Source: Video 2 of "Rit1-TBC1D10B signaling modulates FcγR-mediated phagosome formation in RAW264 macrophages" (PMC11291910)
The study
The authors ask whether the small GTPase Rit1 has a role when RAW264 cells (a mouse macrophage line) engulf antibody-coated particles through Fcγ receptors. The particles are sheep red blood cells coated with rabbit IgG (IgG-Es). They use live imaging, mutant proteins and knockout cells.

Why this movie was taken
It is part of the basic description of where Rit1 is in living cells, here compared with F-actin. The cells co-express TagRFP-Rit1 (wild-type Rit1 with a red fluorescent tag) and GFP-LifeAct (labels F-actin), with no other genetic change stated, and were incubated with IgG-Es. Three panels side by side, all in greyscale: phase contrast (left, "Phase"), TagRFP-Rit1 (middle, "Rit1"), GFP-LifeAct (right, "LifeAct"). Live laser confocal fluorescence, 63× objective; images every 15 s, played at 90 times real time. No clock is printed. The scale bar has no printed value; it is 10 µm in the matching figure.

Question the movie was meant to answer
Where are Rit1 and F-actin in the cell while it interacts with the particles, and how do their distributions compare over time?

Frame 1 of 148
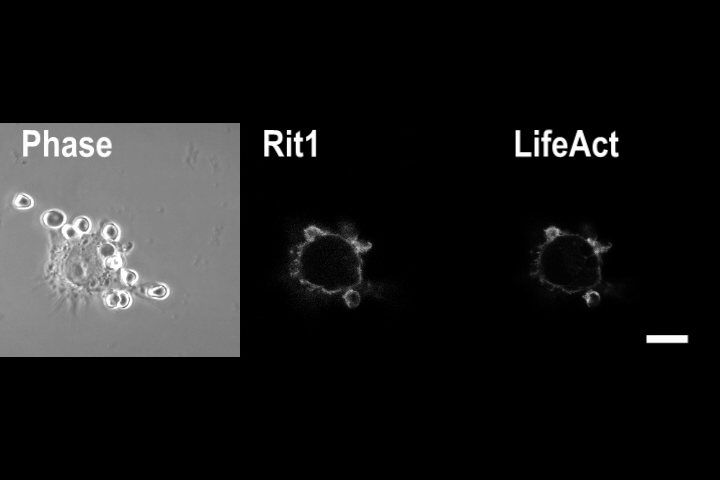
A RAW264 macrophage is already holding several IgG-coated red cells, with some of its plasma membrane drawn up around them, and has probably taken one in. From other work, IgG clusters Fcγ receptors, and Src-family kinases and Syk signal through PI3K and Rho-family GTPases to Arp2/3-driven actin, which pushes a membrane cup around the particle. Actin then normally disassembles from the cup base as the phagosome closes. Rit1 is a Ras-family GTPase that lacks a lipid-anchoring prenyl group and binds acidic membranes through its basic C-terminal tail (PMC10348673). The movie asks whether Rit1 follows the membrane, the actin, or each at different stages.

Phase contrast shows about eleven red cells on or near this macrophage. One at the right margin is phase-dark and fills a round gap in the faint cytoplasmic LifeAct, without a clear Rit1 rim, as expected after uptake. A phase-bright body beside it overlies a shallower gap. TagRFP-Rit1 and LifeAct both outline the cell edge, its fine spikes and a ruffle-like protrusion, while little Rit1 sits inside in this plane. At a red cell on the lower margin, F-actin forms an uneven crescent, strongest on part of the rim, whereas Rit1 surrounds the particle more evenly. That suggests a cup in progress, with Rit1 marking its membrane and actin concentrated where force is probably being generated. One optical section cannot show whether the cup is sealed.

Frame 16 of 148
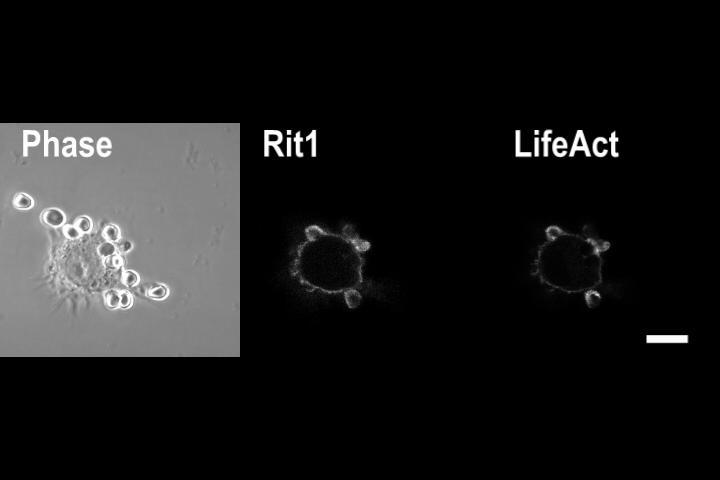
The macrophage is reshaping its surface around red cells it already holds; over these 45 seconds it carries no phase-bright one inside. At the upper-left contact, Rit1 and F-actin resolve from an irregular patch into a clearer ring around a dark centre, consistent with a cup wrapping a particle, though a shift in focal plane could contribute. On the upper-right margin, the ruffle-like protrusion shortens into a rounded knob containing both markers, and the matching small body becomes darker and rounder in phase. Arp2/3-driven actin is probably remodelling here, and Rit1 follows the folded membrane.

Just inside that margin, the phase-dark red cell still fills its gap in the cytoplasm, unchanged. A small actin patch persists where it abuts the bright neighbour, but no clear Rit1 rim surrounds it. The deeper half of that neighbour begins to lose its halo, so it may be sinking further into the cell. At the lower contact, actin keeps its one-sided crescent while Rit1 stays more evenly spread, supporting the earlier distinction between a membrane-wide Rit1 pool and localised actin. The red cell there does not move, but this interval is too short to call the cup stalled.

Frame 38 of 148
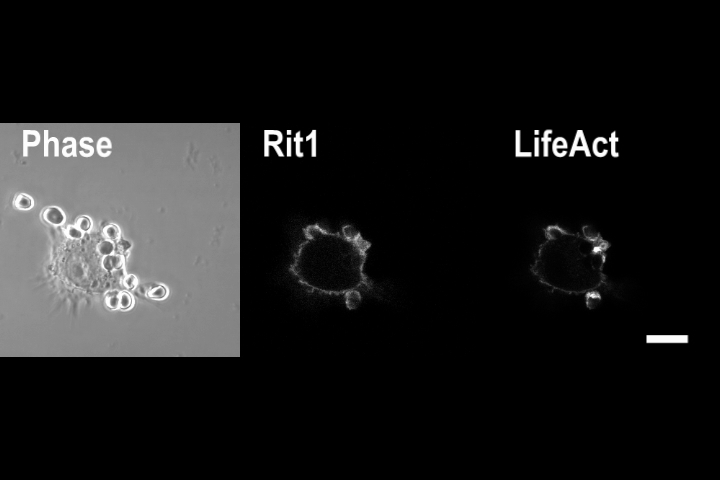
The macrophage now appears to be taking in the material at its right margin beside the phase-dark red cell. Over 75 seconds the bright body there resolves into two closely packed discs, probably two red cells. The deeper one turns grey inside the cell outline and its gap in LifeAct deepens, as expected when cytoplasm surrounds a particle; the outer one is still partly bright, with a faint actin rim.

Between these particles and the adjoining knob, F-actin builds progressively into an intense focus, probably Arp2/3-driven assembly below clustered Fcγ receptors. Rit1 spreads through the knob as it becomes angular, but its peak stays flat and it barely outlines the gaps. Rit1 therefore seems to follow membrane without scaling with actin, though closure cannot be judged in one plane.

At the upper-left cup, both markers fall to about half on the side facing the cell, probably the base starting to clear. Both also trace the uppermost red cell more clearly, suggesting membrane advancing around it. The lower actin crescent thickens on the cell-facing side, and that red cell shifts about 0.8 µm outward. Actin growing at the base may be pushing or squeezing it away rather than drawing it in.

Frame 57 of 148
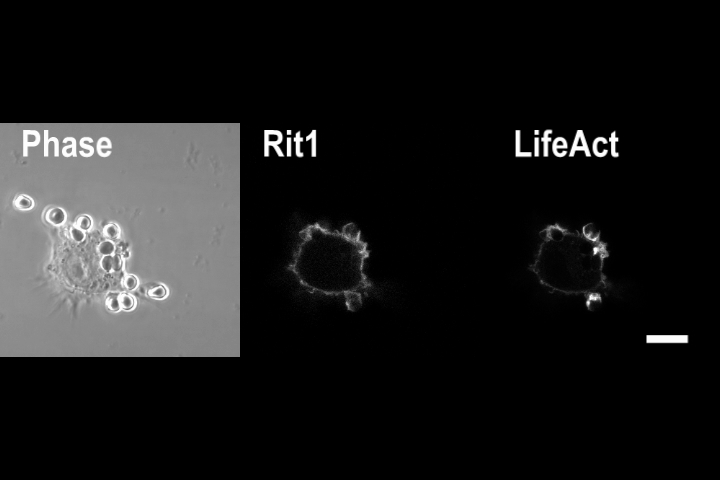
The macrophage is now drawing in a red cell at its upper-left margin. Over one minute this cell moves about 1 µm inward and loses much of its halo on the macrophage-facing side. A round dark gap opens at the same spot, and F-actin and Rit1 both fade from its inner side while staying strong over its outer side. This fits clearing from the cup base as it sinks in, with Rit1 lost there as well as actin.

F-actin around the uppermost red cell nearly doubles, mainly along the cell-facing part of its rim, while Rit1 there changes little. That cell stays phase-bright, so actin assembly has outpaced any visible uptake. The lower crescent also remains strong and spreads along one flank, yet that red cell is displaced another 0.6 µm outward.

At the right margin, the gaps persist with little actin on their inner sides, consistent with actin clearing from the deeper part of a phagosome. The outer of the two paired discs now greys too, a little after its partner. The neighbouring knob breaks into small lobes containing both markers, but the intense focus remains mainly actin. Beyond the upper-left cup, a large outlying red cell starts to shift toward the macrophage.

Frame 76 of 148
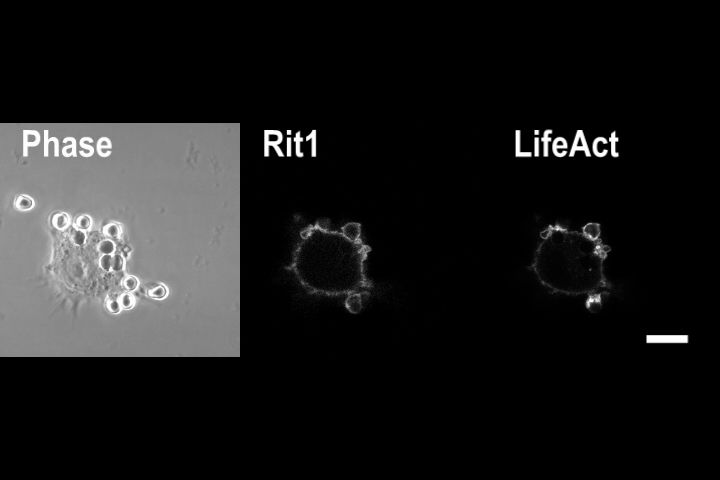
The macrophage now appears to have wrapped most of the upper-left red cell. Over one minute this red cell moves a further 0.8 µm inward, loses most of its remaining halo and its edge turns irregular. LifeAct and Rit1 both thin along the flanks of its dark gap and remain mainly as a bar on the outer side. This fits clearing that spreads from the base of a cup toward a closing rim, although sealing cannot be shown in one plane. Just beside it, the membrane opens into a small empty loop outlined by both markers, probably a ruffle or fold. The outlying red cell beyond it is drawn about 1 µm closer and changes from a broad grey disc to a compact bright one, probably tilting as the macrophage pulls it in.

At the right margin, the intense actin focus shrinks and the lobes open into similar loops that Rit1 still traces. Rit1 therefore persists on surface membrane as the local actin declines.

Around the upper-right red cell, both markers now form fuller rings, yet it stays phase-bright. The lower particle gains a rounder Rit1 outline while its actin remains on the cell-facing side, and it is now displaced nearly 2 µm outward. In other work, RAW macrophages can squeeze soft targets at the base without completing uptake (PMC8585483). An actin spot without clear Rit1 appears at the inner end of the cleft between the paired discs; its identity is uncertain.

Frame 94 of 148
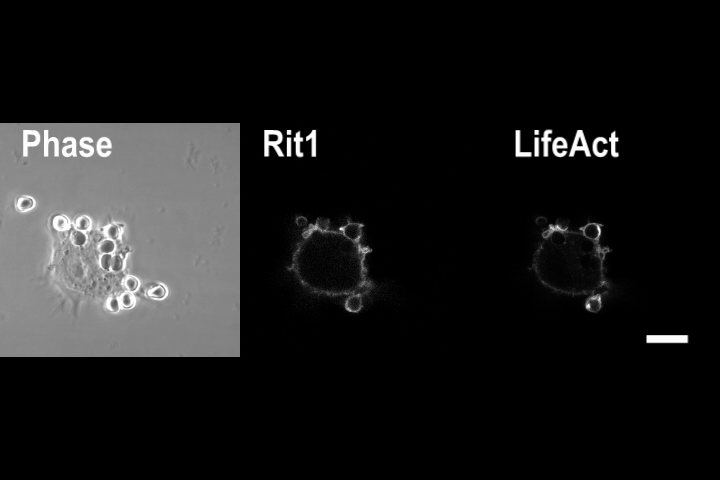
The macrophage is now extending membrane and actin around red cells it had only held. At the upper-right red cell, F-actin shifts over one minute from the cell-facing base to the far side, and its ring closes around a dark centre with pointed tips. The red cell's halo also thins and becomes ragged, so this cup is probably nearing completion, though one plane cannot show sealing. Rit1 rings it more evenly.

At the outermost upper-left red cell, which has come to rest against its neighbour and is still phase-bright, a thin arc rises on its far side and becomes nearly a ring, clearer with Rit1 than LifeAct: probably a membrane sheet with little actin, or one entering focus.

The engulfed upper-left red cell rounds into a smooth grey disc with a faint actin outline. The bar I read as its closing rim curves beneath the neighbouring outer red cell, so it may at least partly be that particle's cup.

The right-margin actin focus and deep spot fade, while Rit1 remains on the collapsing folds. At the lower particle, actin thins at the base and spreads around toward the outer end, and the red cell's outward drift reverses, bringing it about 0.5 µm back toward the macrophage.

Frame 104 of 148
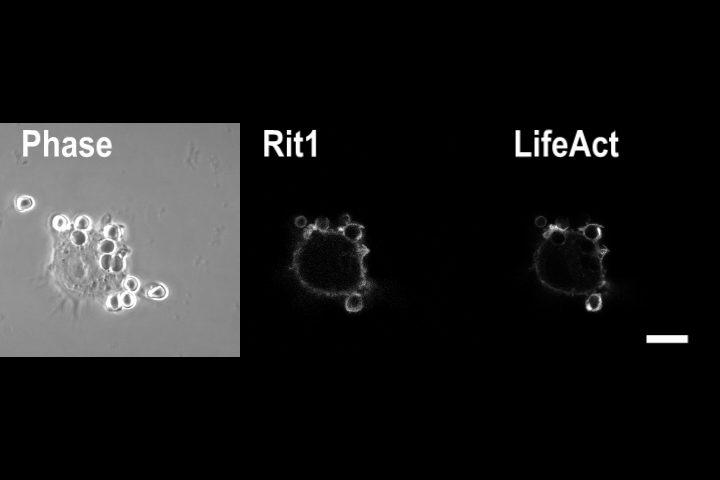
The macrophage is now pushing fresh membrane around the upper-right cup and advancing its wrap of the lower red cell. Beside the upper-right particle, a short spike grows within 30 seconds into a rounded grey lobe. Rit1 clearly outlines it while LifeAct is only faint, so this is probably a thin ruffle or an actin-poor bleb, another case of Rit1 marking membrane without dense actin. F-actin stays strongest on that cup's far side and its tips persist, so I see no clear completion yet.

At the lower red cell, actin continues to move from the base to the outer side, completing a stronger ring, and a dark, uneven edge develops along the outer rim in phase, breaking the halo. The red cell moves another 0.6 µm toward the macrophage. The cup is therefore advancing, probably with actin at its outer end now pushing or squeezing the particle inward. Rit1 still surrounds it more evenly.

The outermost upper-left red cell keeps its thin ring, now rounder in both markers and still clearer in Rit1, but stays phase-bright. The right-margin folds contract into a compact point that retains both markers. The internalised-looking red cells change little.

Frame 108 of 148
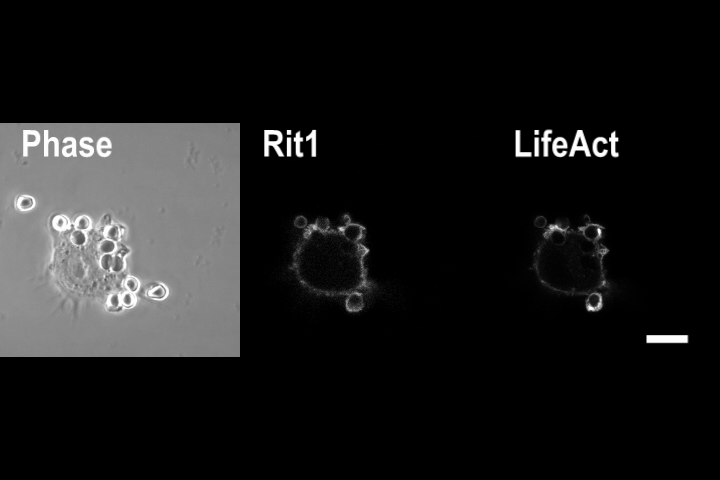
The macrophage appears to be pulling back the small lobe beside the upper-right cup as F-actin builds around it. In this single 15-second step the lobe becomes smaller and darker in phase. LifeAct, only faint there before, comes to outline it as a small ring, while Rit1 was already present and now marks a more compact ring. This order and speed, membrane first and actin seconds later, favours the bleb reading over a ruffle: in other cells, blebs expand without a cortex, then reassemble actin and retract with myosin. Myosin is not labelled, one step is little evidence for retraction, and a small focal shift could add to the change. Either way, Rit1 was on this membrane before actin became prominent.

The folds at the right margin sharpen into a triangular point that Rit1 outlines. Actin stays strong on the far side of the upper-right cup and around the lower red cell, whose dark outer edge persists, but neither shows clear further uptake. So short a step says nothing about whether these cups are slow.

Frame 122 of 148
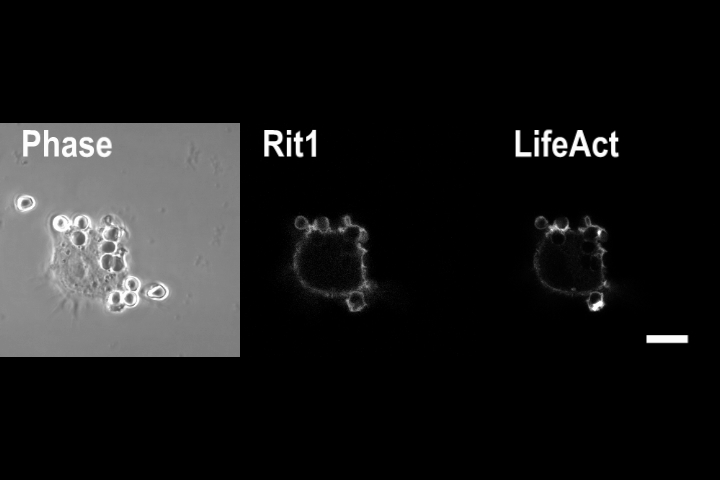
The macrophage is now clearing the inner side of the upper-right cup while it concentrates F-actin at the outer end of the lower one. Over 45 seconds LifeAct and Rit1 both fade where the upper-right red cell faces the cell body, and this red cell greys and starts to slide inward, by about 0.5 µm. Rit1 and actin persist on its outer side, where actin narrows to a compact spot and a thin veil spreads beyond, probably a ruffle. Rit1 thus appears to leave the cup base together with actin, as at the upper-left cup.

At the lower red cell, LifeAct shifts from a fuller ring to an intense patch facing away from the macrophage, where the ragged dark edge in phase persists. Arp2/3-driven assembly at an advancing or closing rim is the likely cause. The red cell moves another 0.5 µm back toward the macrophage but remains outside the cell body. Rit1 keeps a more even, now angular outline without a matching patch.

The lobe persists as a slender loop with rising actin instead of retracting further, which weakens my bleb interpretation. On the outermost upper-left red cell, actin is now rising on a ring that Rit1 marked first. Actin also traces the red cell above the engulfed upper-left one more strongly, suggesting another cup developing. The right-margin folds shrink.

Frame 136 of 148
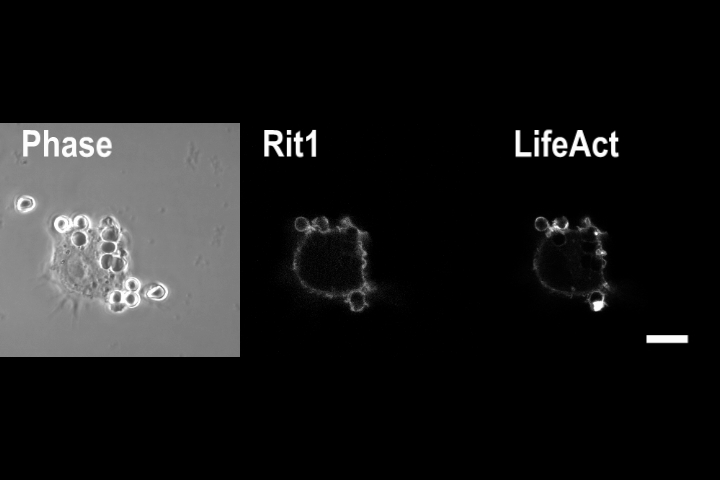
The macrophage now appears to be drawing in the upper-right red cell. Over 45 seconds this red cell loses its remaining patchy halo, slides about 0.5 µm further in and becomes a larger, smoother grey disc, while the veil beyond it recedes and the cell margin flattens over it. The actin ring there fades to a small spot at the outer margin, consistent with depolymerisation around a closing or newly closed phagosome. Rit1 now weakens on the outer part too, after the inner side, while the nearby cell edge stays labelled. So Rit1 is probably leaving or thinning on that membrane; a focal shift could contribute.

At the lower red cell, F-actin condenses further into a compact mass in the phase-dark body beyond its outer end, while Rit1 keeps a rounder, even outline; the red cell's inward movement has stopped. Above the engulfed upper-left red cell, actin spreads onto the outer side, supporting an advancing cup, although that cell remains phase-bright. On the outermost red cell beside it, actin keeps rising while Rit1 does not. A fresh actin focus also flares in the right-margin folds without a comparable Rit1 increase and is already dimming, showing a brief burst of local actin assembly.

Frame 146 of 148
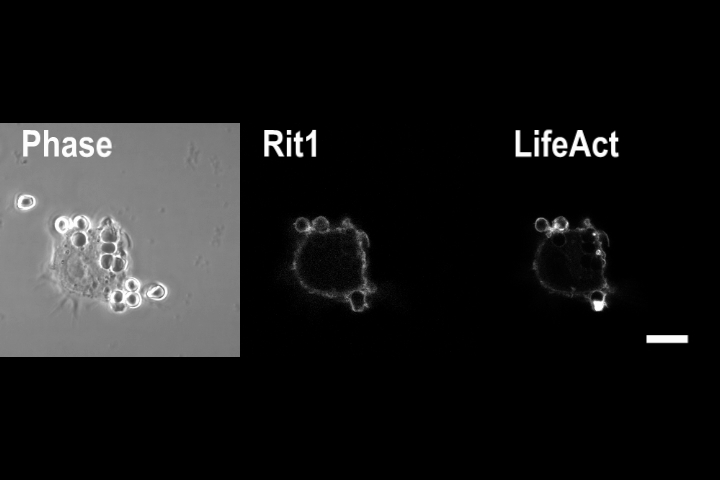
The macrophage is putting out a new thin membrane sheet beyond the recently wrapped upper-right red cell. Over 30 seconds a curved edge rises from the flattened margin and darkens in phase. Rit1 traces it as a clear arc and LifeAct more faintly, so this is probably a ruffle, with Rit1 again marking membrane that holds little actin. The red cell beneath stays grey and sinks slightly further, its residual actin spot shrinks and no Rit1 ring returns, which supports uptake and loss of both markers there, though sealing remains unproven.

At the lower red cell, F-actin stays packed in the body beyond its outer end, with a sharp, flat boundary against the particle. Rit1 lines this increasingly tapered structure without filling it, so the actin sits inside a Rit1-bearing protrusion. The particle has regained its starting distance from the cell but has still not entered.

Above the engulfed upper-left red cell, actin nearly doubles on the outer side while staying strong at the base, so it now surrounds more of the rim; this supports a cup still advancing over a phase-bright particle, though the particle entering the focal plane could add to it. The other internalised-looking red cells change little.

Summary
IgG on the red cells clusters Fcγ receptors, which in other work drive Arp2/3-dependent actin assembly to push a membrane cup around each particle. The recording covers just under 8 minutes. One red cell at the right margin was already phase-dark at the start. Beside it, two closely packed discs, probably two red cells, turned grey in turn, the deeper by about 2 minutes and the outer by about 4. The upper-left red cell sank about 3 µm inward between about 2 and 4.5 minutes, and the upper-right one greyed and moved in between about 5 and 7.25 minutes, so uptake was staggered and overlapping. At the last two, actin cleared first from the side facing the cell and lasted longest on the outer side, consistent with a closing phagosome. Other cups did not finish. At the lower red cell, actin thickened at the base while the particle was displaced nearly 2 µm outward by 4 minutes; actin then moved to the outer end, and the particle came back about 2 µm by the end without entering. Two upper-left red cells gained rings but stayed phase-bright. Sealing could not be confirmed in one optical section.

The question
Rit1 and F-actin share the cell edge, spikes, ruffles and cup membranes, but their intensities diverge. Rit1 lies fairly evenly along the surface membrane and around held particles, while F-actin gathers in crescents, spots and masses (frames 1, 57, 122, 146). Rit1 also comes first on some membrane: the lobe at frame 104 and the ring on the outermost upper-left red cell, where actin caught up over about 2 minutes, as well as the new arc at frame 146. At cups that go on to enter, both markers fade together from the inner side, and no clear Rit1 rim surrounds internalised-looking red cells. The movie answers the question clearly for the plasma membrane and cups, but only partly for closure and sealed phagosomes. It shows one cell in one plane and cannot show whether Rit1 acts in uptake.

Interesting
First, the position of actin at the lower cup matches the particle's motion: outward while actin builds at the base, back inward once it gathers at the outer end. Actin, with or without myosin, may push or squeeze the particle; RAW macrophages can squeeze soft targets without finishing uptake (PMC8585483). A neighbouring red cell may also hold it. The motion is clear, the cause uncertain. Testing: 3D imaging with myosin II and Arp2/3 markers, inhibitors, and isolated particles.

Second, Rit1 leaves cups from the inner side with actin: at the upper-left cup mainly between frames 29 and 57, and at the upper-right between about frames 94 and 136. The authors' GFP-Rit1 movie shows a similar loss around another red cell within about a minute. Rit1 may detach as phosphoinositides or surface charge change, since its basic tail binds acidic lipids (PMC10348673). Confidence in the loss is moderate because focus and membrane thinning may contribute; the mechanism is a guess. Testing: z-stacks with a general membrane marker, PIP2, PIP3 and charge probes, tail mutants, and outside-particle staining.

Third, neighbouring red cells on the same macrophage meet different fates, with some entering within 2 to 3 minutes and others still outside after nearly 8. Local IgG spacing, which controls how readily engulfment starts (PMC8175083), or a limited membrane supply could explain this. The difference is clear, its cause a guess. Testing: particles with defined IgG density and number.

